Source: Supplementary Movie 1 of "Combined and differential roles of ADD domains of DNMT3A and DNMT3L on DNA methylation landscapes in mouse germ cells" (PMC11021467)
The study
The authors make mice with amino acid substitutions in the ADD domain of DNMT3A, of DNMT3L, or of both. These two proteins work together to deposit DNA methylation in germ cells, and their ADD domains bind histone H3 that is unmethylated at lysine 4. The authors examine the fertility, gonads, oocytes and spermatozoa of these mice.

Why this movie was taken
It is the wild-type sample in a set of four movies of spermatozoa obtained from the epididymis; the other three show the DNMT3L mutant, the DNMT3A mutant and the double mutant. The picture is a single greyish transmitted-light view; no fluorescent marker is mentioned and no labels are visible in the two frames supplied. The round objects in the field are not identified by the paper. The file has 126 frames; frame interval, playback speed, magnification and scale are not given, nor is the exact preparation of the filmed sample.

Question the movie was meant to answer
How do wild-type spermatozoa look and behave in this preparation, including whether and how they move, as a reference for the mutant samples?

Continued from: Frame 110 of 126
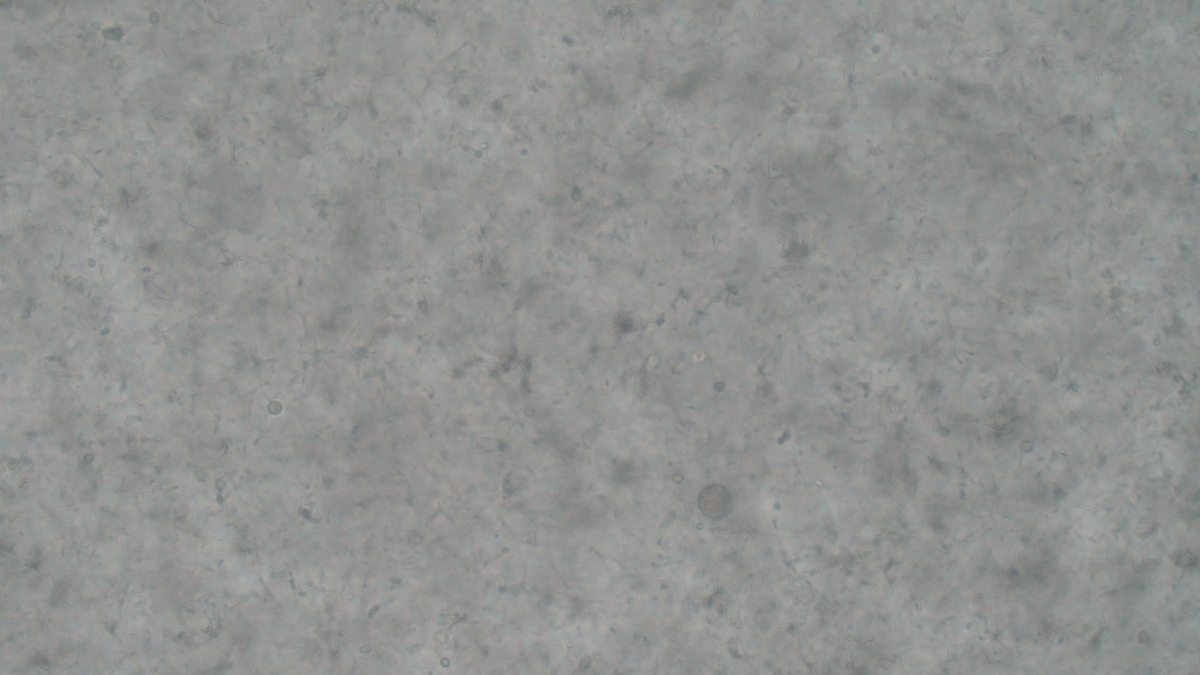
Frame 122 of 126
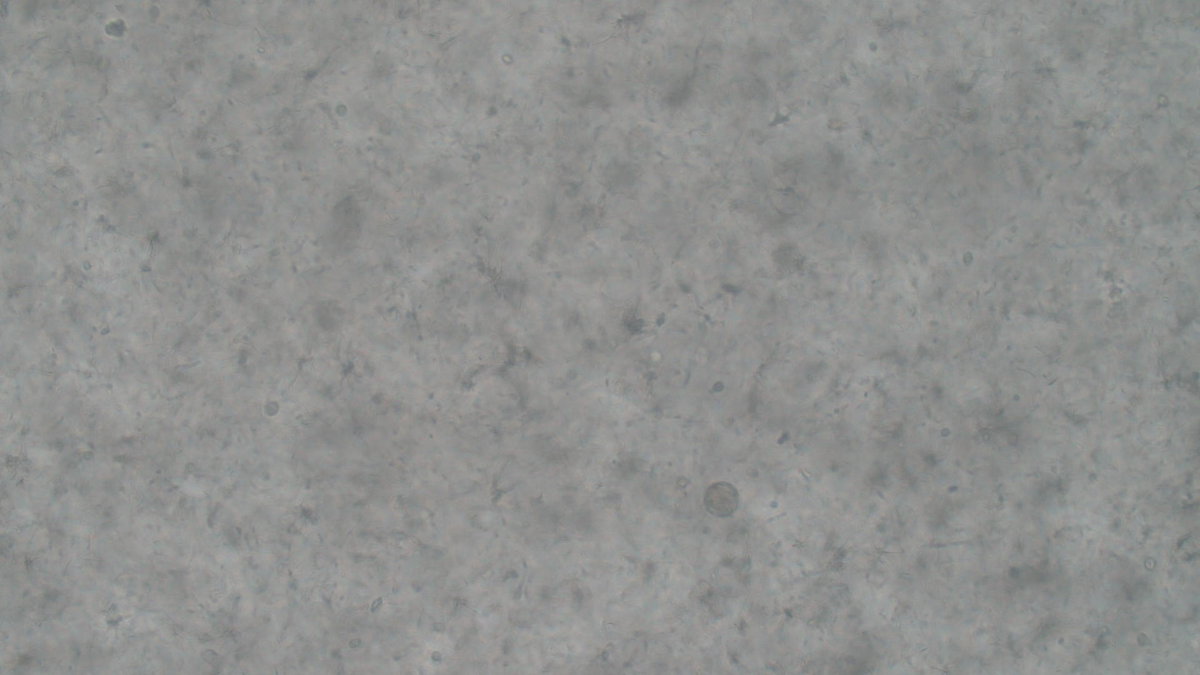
The wild-type sperm are still beating as the recording nears its end, with fine threads rearranging at every sampled moment. Near the centre, the joined knot keeps its crown of moving tails and edges slightly toward the small dark body beside it. That body has not moved since the first frame, so the knot makes the approach. One or more thin threads span the gap in many frames. They may be tails of the knot's own sperm reaching past the body, or a strand of mucus or tail caught on something stuck to the glass; turning of the knot in depth would also shorten the gap. In the spiky cluster to its left, the lower projection fades and a curved thread comes to bridge two knots, perhaps a bent tail or shared strand, so the group remains loose and changeable.

The granular sphere creeps sideways while its neighbouring ring moves down the field, with similar spacing but a changing angle, so a rigid attachment remains unlikely. As a baseline, the movie supports continued motility, but not swimming speed, progressive swimming or the motile fraction.

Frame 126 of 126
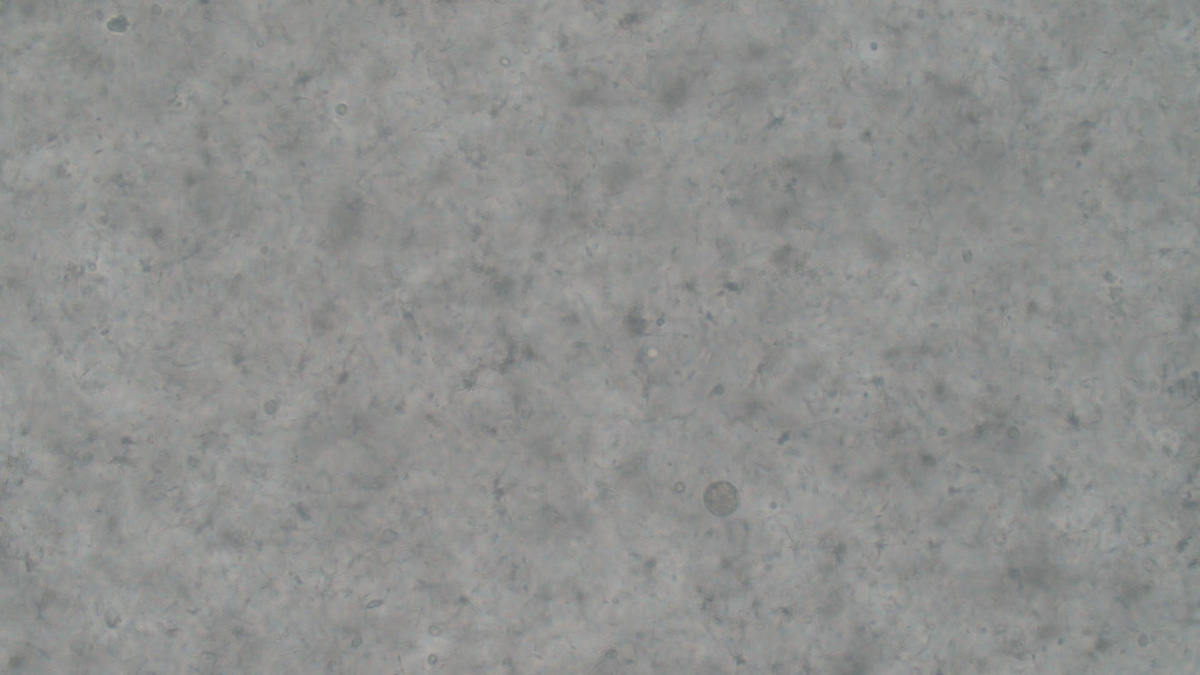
The wild-type sperm are still beating in the final frames, and the fine threads around them change even between neighbouring frames. The joined knot near the centre and a small dark knot left of it show this best: each core holds almost the same place, while the threads fanning from it change angle and visibility from frame to frame. These are probably flagella, bent by dynein, on sperm held together or by their heads, though passing sperm could add to the effect. The spiky cluster nearby behaves similarly. The granular sphere barely moves, and a ring near the knot stays almost still, so no strong current is sweeping the field.

Because the frame interval is unknown and flagella cannot be matched between frames, beat frequency cannot be read here. The recording may span only seconds, so beating to the end says little about how long ATP supply would last. The wild-type baseline is therefore a dense, actively motile sperm population in which many sperm are gathered in head-to-head knots; forward swimming by single cells remains undemonstrated.

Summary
Mature mouse sperm carry compacted DNA in a hooked head and move by dynein-driven bending of a long flagellum. From other work, leaving the quiescent epididymis for a bicarbonate- and calcium-containing medium raises cAMP and activates beating. Here the wild-type germline has delivered a dense sperm population. Dark bodies and fine threads, probably heads and parts of flagella, rearrange at every sampled moment from frame 1 to 126, with no clear decline. Many sperm are gathered in star-shaped knots, a dark core with a fan of changing tails, as heads stuck together with tails free would look; one comes away from a dense patch by about frame 11. Another travels about two and a half sphere widths between frames 1 and 88, slowing as it goes, then a second knot approaches from the opposite side and the two overlap by about frame 100, remaining one crowned star to frame 126. A strand beside a nearby clump comes and goes in focus from the first frames to at least frame 88 while both drift. Small rings move unequally and the granular sphere creeps slightly, as uneven stirring plus weak flow would produce. Elapsed time is unknown, so frame numbers are the only times.

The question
The movie answers partly. Wild-type sperm are abundant, dispersed with many small head-to-head knots, and actively beating. The best evidence is tails that change frame by frame around nearly still cores, visible from about frame 11 onward, which bulk flow would not readily explain. In the double-mutant recording, the field's fine pattern stays almost the same from frame to frame, so the rearrangement here is not simply camera noise, although focus, density and perhaps frame rate differ. Some dark bodies never move, so immotile cells or debris are present. Individual sperm could not be followed along clear paths, so forward swimming, speed, beat frequency and motile fraction remain unmeasured, and head shape is unresolved. It is a qualitative baseline, and one movie per genotype cannot establish a difference.

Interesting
First, knots of beating sperm meet near the centre (frames 82 to 100) and stay together. Confidence is high that their images converge, moderate that they joined rather than overlapped in depth, and low for what holds them: head adhesion, mucus or released DNA. From other work, head-to-head agglutination occurs in many mammals (PMC7463926) and large sperm groups push against themselves (PMC4123693). High-speed imaging through depth with DNA and membrane dyes, with and without DNase, could test this.

Second, the granular sphere persists throughout, about three and a half times as wide as the small rings. A rod, probably a sperm, stays at its edge from about frame 25 to 57, whereas the ring nearby moves independently. It could be a shed germ cell, an epithelial cell or a droplet; without a scale, its size cannot be judged. Calibrated imaging with DNA and germ-cell markers would identify it; counts across genotypes could show whether germ-cell shedding changes.

Third, many small dark bodies, including one beside the meeting knots and one to the sphere's upper right, stay exactly in place from frame 1 to 126. They do not appear in the same places in the other movies, which argues against dirt on the camera but leaves dead or adherent sperm, or debris on the glass. Confidence in their immobility is high, in their identity low. Viability staining and moving the stage would separate these.

